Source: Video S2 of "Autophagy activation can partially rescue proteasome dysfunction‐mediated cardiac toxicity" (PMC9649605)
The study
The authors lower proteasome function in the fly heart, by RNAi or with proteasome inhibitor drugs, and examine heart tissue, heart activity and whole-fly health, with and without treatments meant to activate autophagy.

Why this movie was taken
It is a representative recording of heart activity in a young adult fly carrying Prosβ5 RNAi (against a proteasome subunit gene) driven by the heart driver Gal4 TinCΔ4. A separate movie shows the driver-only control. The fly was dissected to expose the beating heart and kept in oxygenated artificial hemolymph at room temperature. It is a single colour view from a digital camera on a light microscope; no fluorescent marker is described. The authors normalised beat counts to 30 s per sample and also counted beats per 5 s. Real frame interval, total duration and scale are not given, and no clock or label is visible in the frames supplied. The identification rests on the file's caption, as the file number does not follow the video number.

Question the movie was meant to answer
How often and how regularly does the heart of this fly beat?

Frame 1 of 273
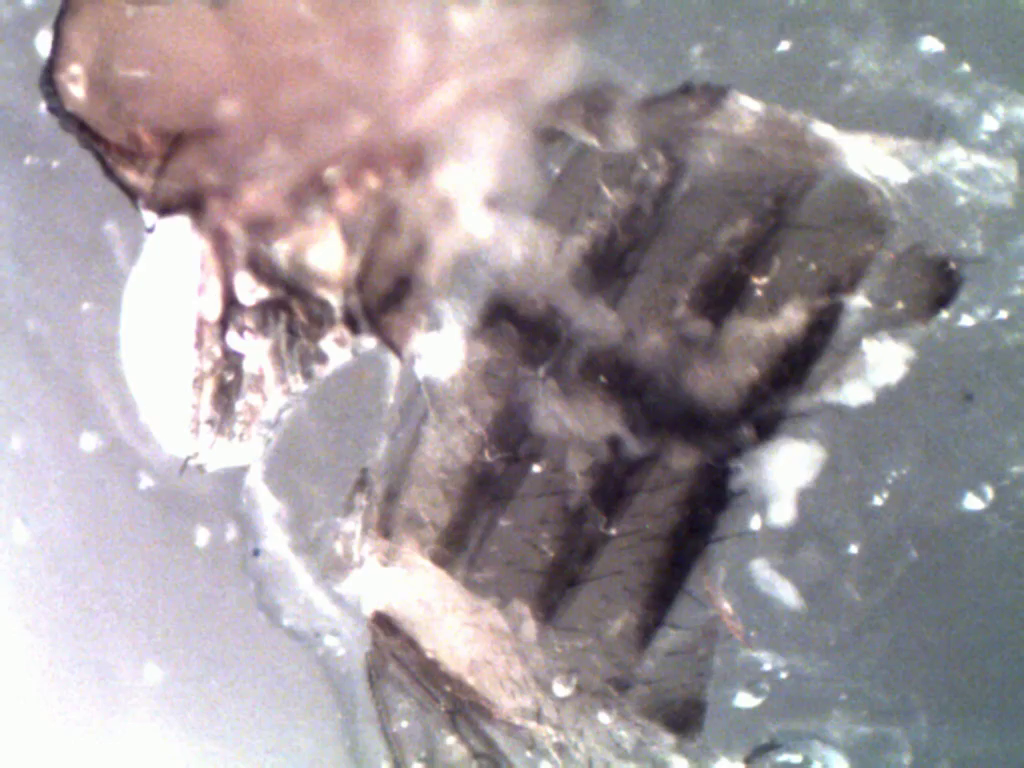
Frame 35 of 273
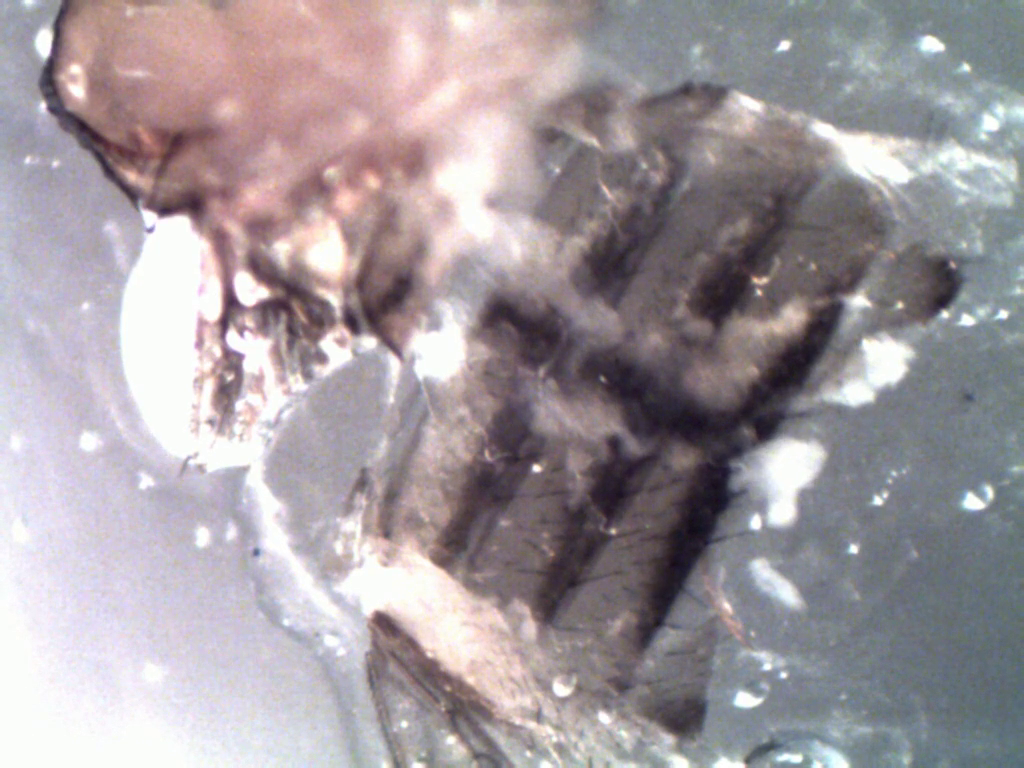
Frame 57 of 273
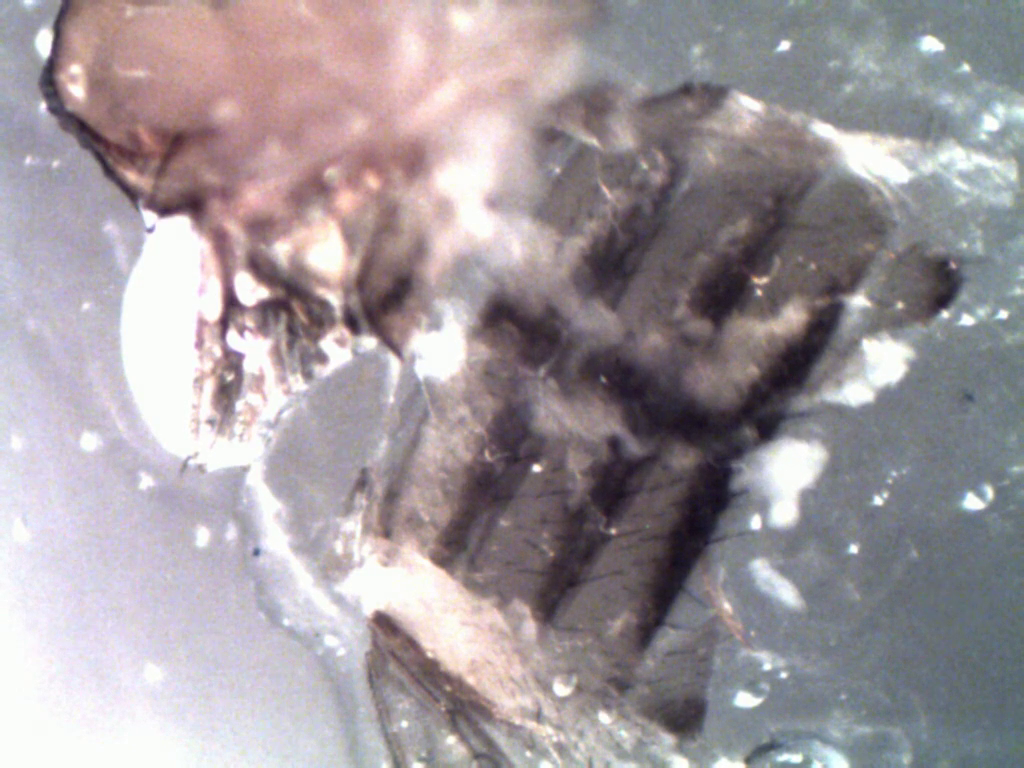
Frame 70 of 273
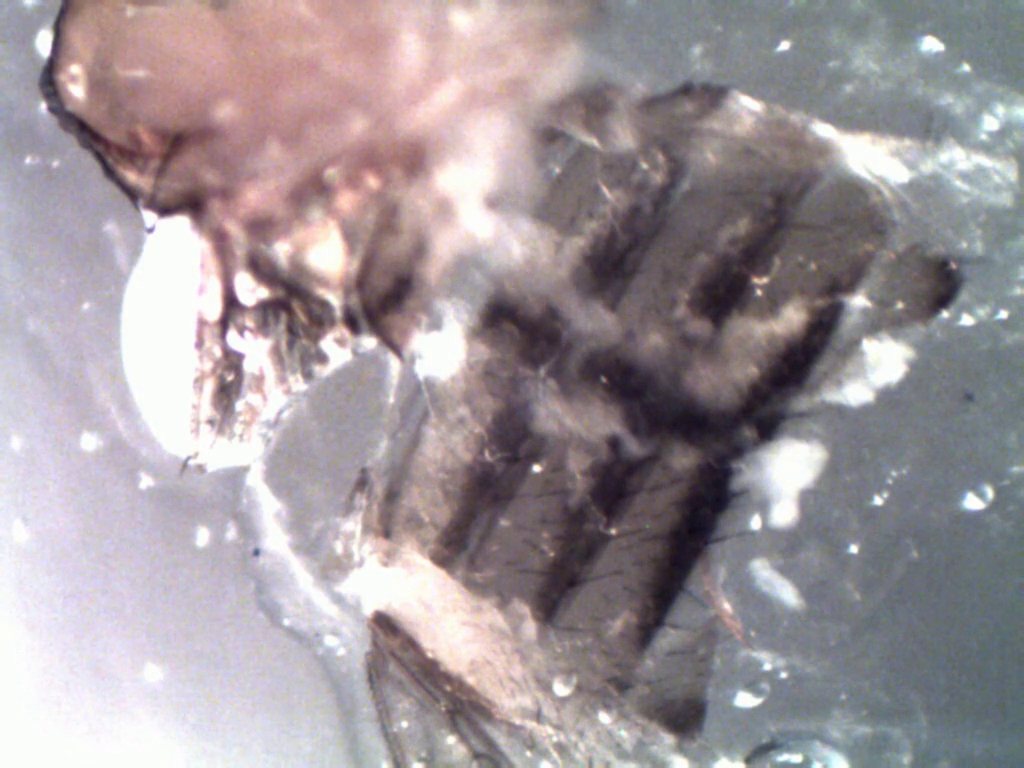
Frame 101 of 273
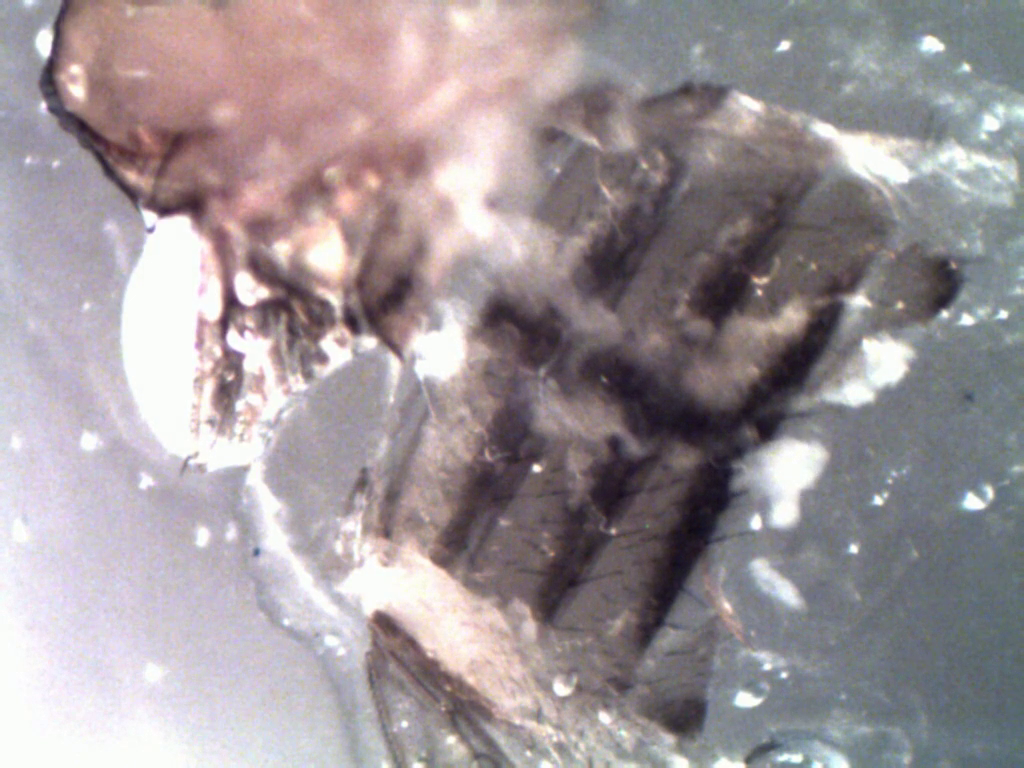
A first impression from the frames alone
The heart alternates between sustained beating and long full stops, and resumes at once at full strength. From the frame-by-frame notes, the heart is still in 1-37, beats in 38-148, is still for 69 frames (about 25 beat intervals) and beats again in 218-273. The first beats after each silence are as strong as the others. The contact sheets are too sparse to show single beats, but they show no change in the carcass that would explain the switches. Inference: the muscle can contract throughout and what switches is triggering, through the pacemaker currents, calcium release or an outside input. Loss of a proteasome subunit might have been expected to weaken contraction first, so intermittent triggering with apparently preserved strength points toward channel or calcium-handling proteins. The driver-only recording compared in the summary had still stretches of at most seven or eight frames. One fly of each genotype does not establish an RNAi effect.

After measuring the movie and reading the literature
Fly heart with weakened proteasome stops and restarts
In one fly whose heart makes less of a proteasome part, the front of the heart twice stood still and relaxed and twice restarted with full-sized but uneven beats; the same group had already reported temporary heart stops in flies given a proteasome-blocking drug.

The tests that would decide the cause are missing: no second RNAi-only fly, no electrical or calcium signal, no known frame rate, and no sight of rear-heart beating. None can be run on these files. The length of the stop repeats in 0 of 5 other movies, including both with the same RNAi plus a second treatment.

The observation itself holds. In this one fly the front of the heart is still in frames 1-37, beats in 38-148, is still in 149-217 and beats again in 218-273. Both silences are at noise level; adding scaled real beats to the long silence shows that beats of 15-20% of normal size would have been seen, whereas 5% beats would not. No frame repeats and the carcass does not shift at any of three switches. In both silences the tissue rests beyond the level reached between beats, towards relaxation. At both restarts the beats are full-sized: the very first rank 2nd and 11th among 45-52. The plain description is diastolic asystole of the front heart, with contraction preserved.

The first reader missed a second motion. Tissue at the rear of the abdomen moves about once per ten frames through both silences, without detected phase relation to front beats. It is largest in a white mass outside the carcass, so a gut or other visceral remnant is likelier than rear heart. Because fast beating is visible only in the front half, a stop of the whole heart is not shown, and conduction block stays open.

The interpretation is partly supported. Failed triggering, or failed spread, is a fair inference; channel or calcium-handling proteins are not, since nothing of that kind was measured. Wild-type larval hearts stop in diastole and restart under osmotic stress, and mitochondrial loss is another route. An RNAi effect is untested here: irregularity within bouts is close to control (CV 0.48 and 0.43), and three frames per beat is too coarse for rhythm statistics.

The paper reports arrhythmia of 0.2-4 beats per second and plots beats per 5 s, with RNAi points down to 2 and bortezomib points down to 1. Such counts merge silence with slow beating; no figure opened shows stop length, resting position or restart strength. The same group described periods of asystole in carfilzomib flies in 2017, and asystoles are counted in ageing fly hearts. What remains new is small: the relaxed arrest and full-sized restart, measured in one knockdown fly.

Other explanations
Rough weights as the cause; they overlap.
1. Mechanosensitive arrest from dissection, osmotic or stretch stress, about 25%. For: wild-type larval hearts stop in diastole for tens of seconds after hypo-osmotic shock and restart spontaneously; the heart here is also more relaxed in silence than between beats. Against: no carcass step at 3 of 3 switches; no phase-lock to the rear rhythm. Slow stretch and saline not tested.
2. Energy or mitochondrial failure, about 20%. For: mitochondrial loss in the paper. Against: no fade before the stop, full first beats.
3. Conduction block or front/rear dissociation, rear heart beating at about 10 frames, about 12%. For: rear rhythm through 2 of 2 silences; slow (7-14 frame) motion of this sort is in 0-1 blocks in S1, S3, S4, S6; in S5 (34 blocks) it matches that heart's own beat of about 12 frames, so a heart can move at this pace. Against: here it is largest in a white mass outside the carcass (about 2 px, against 0.3-0.9 px in the wall) with a broad plateau, which fits a gut or other visceral remnant better.
4. Ordinary reversal or nerve-driven pause, about 10%. Only an occasional end-diastolic pause is described in intact flies. Direction of beats not measurable here.
5. Frozen frames, focus or stroboscopic alias, under 2%.
6. Handling: brightness dips at 209-213 just before the restart at 218, but not at 37 or 149; 1 of 3 switches.

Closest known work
Nearest, passages opened: PMC5736585, same group, 2017: CFZ or BTZ reduced beats, caused arrhythmia and, at least in CFZ flies, 'periods of asystole where heart beating temporarily ceased', with videos. Same: temporary stops with impaired proteasome. Left as new: heart RNAi instead of drug, plus measured relaxed resting position and full-sized restart, in 1 fly.
PMC9649605 (source, opened): arrhythmia as beats per 5 s.
PMC4087024 (opened): asystoles counted in fly hearts, more with age and CaMKII inhibition; no proteasome.
PMC2932686 (opened): diastolic arrests with spontaneous restart under mechanical or osmotic stress in larvae; no proteasome defect needed.
PMC5242305 (opened): longer diastolic interval and arrhythmia with age; knockdown of a ubiquitin-conjugating enzyme gives early heart dysfunction; no stop-start bouts in passages read.
PMC5459509 (opened): KCNQ and sei bursts of action potentials, not long relaxed stops.
PMC5362267 (opened): occasional end-diastolic pauses only.
PMC1526757 (opened): genital-tract rhythms of a few per minute, slower than the rear rhythm here if the frame-rate guess holds.

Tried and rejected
Frozen or repeated frames: none. Carcass jolt at switches: 0 of 3; brightness dip before 1 of 3. Small beats in silence: none, but beats under about 15% of normal would be missed; my first estimate of 11% from noise was too optimistic. Phase-lock of front beats to rear rhythm: none. Fast beat in the rear half: not detected, possibly hidden by fat. Stronger first beats after a stop: p=0.02 or 0.05 by threshold, confounded by detrending. Longer first beats: two frames wide at 2 of 2 restarts, but also at 99 and 143. In-bout irregularity as RNAi effect: interval CV 0.48 here, 0.43 in control, so no clear difference. Rear rhythm in other movies: 0 to 1 blocks in S1, S3, S4, S6; 34 in S5, where it is at the heart's own pace.

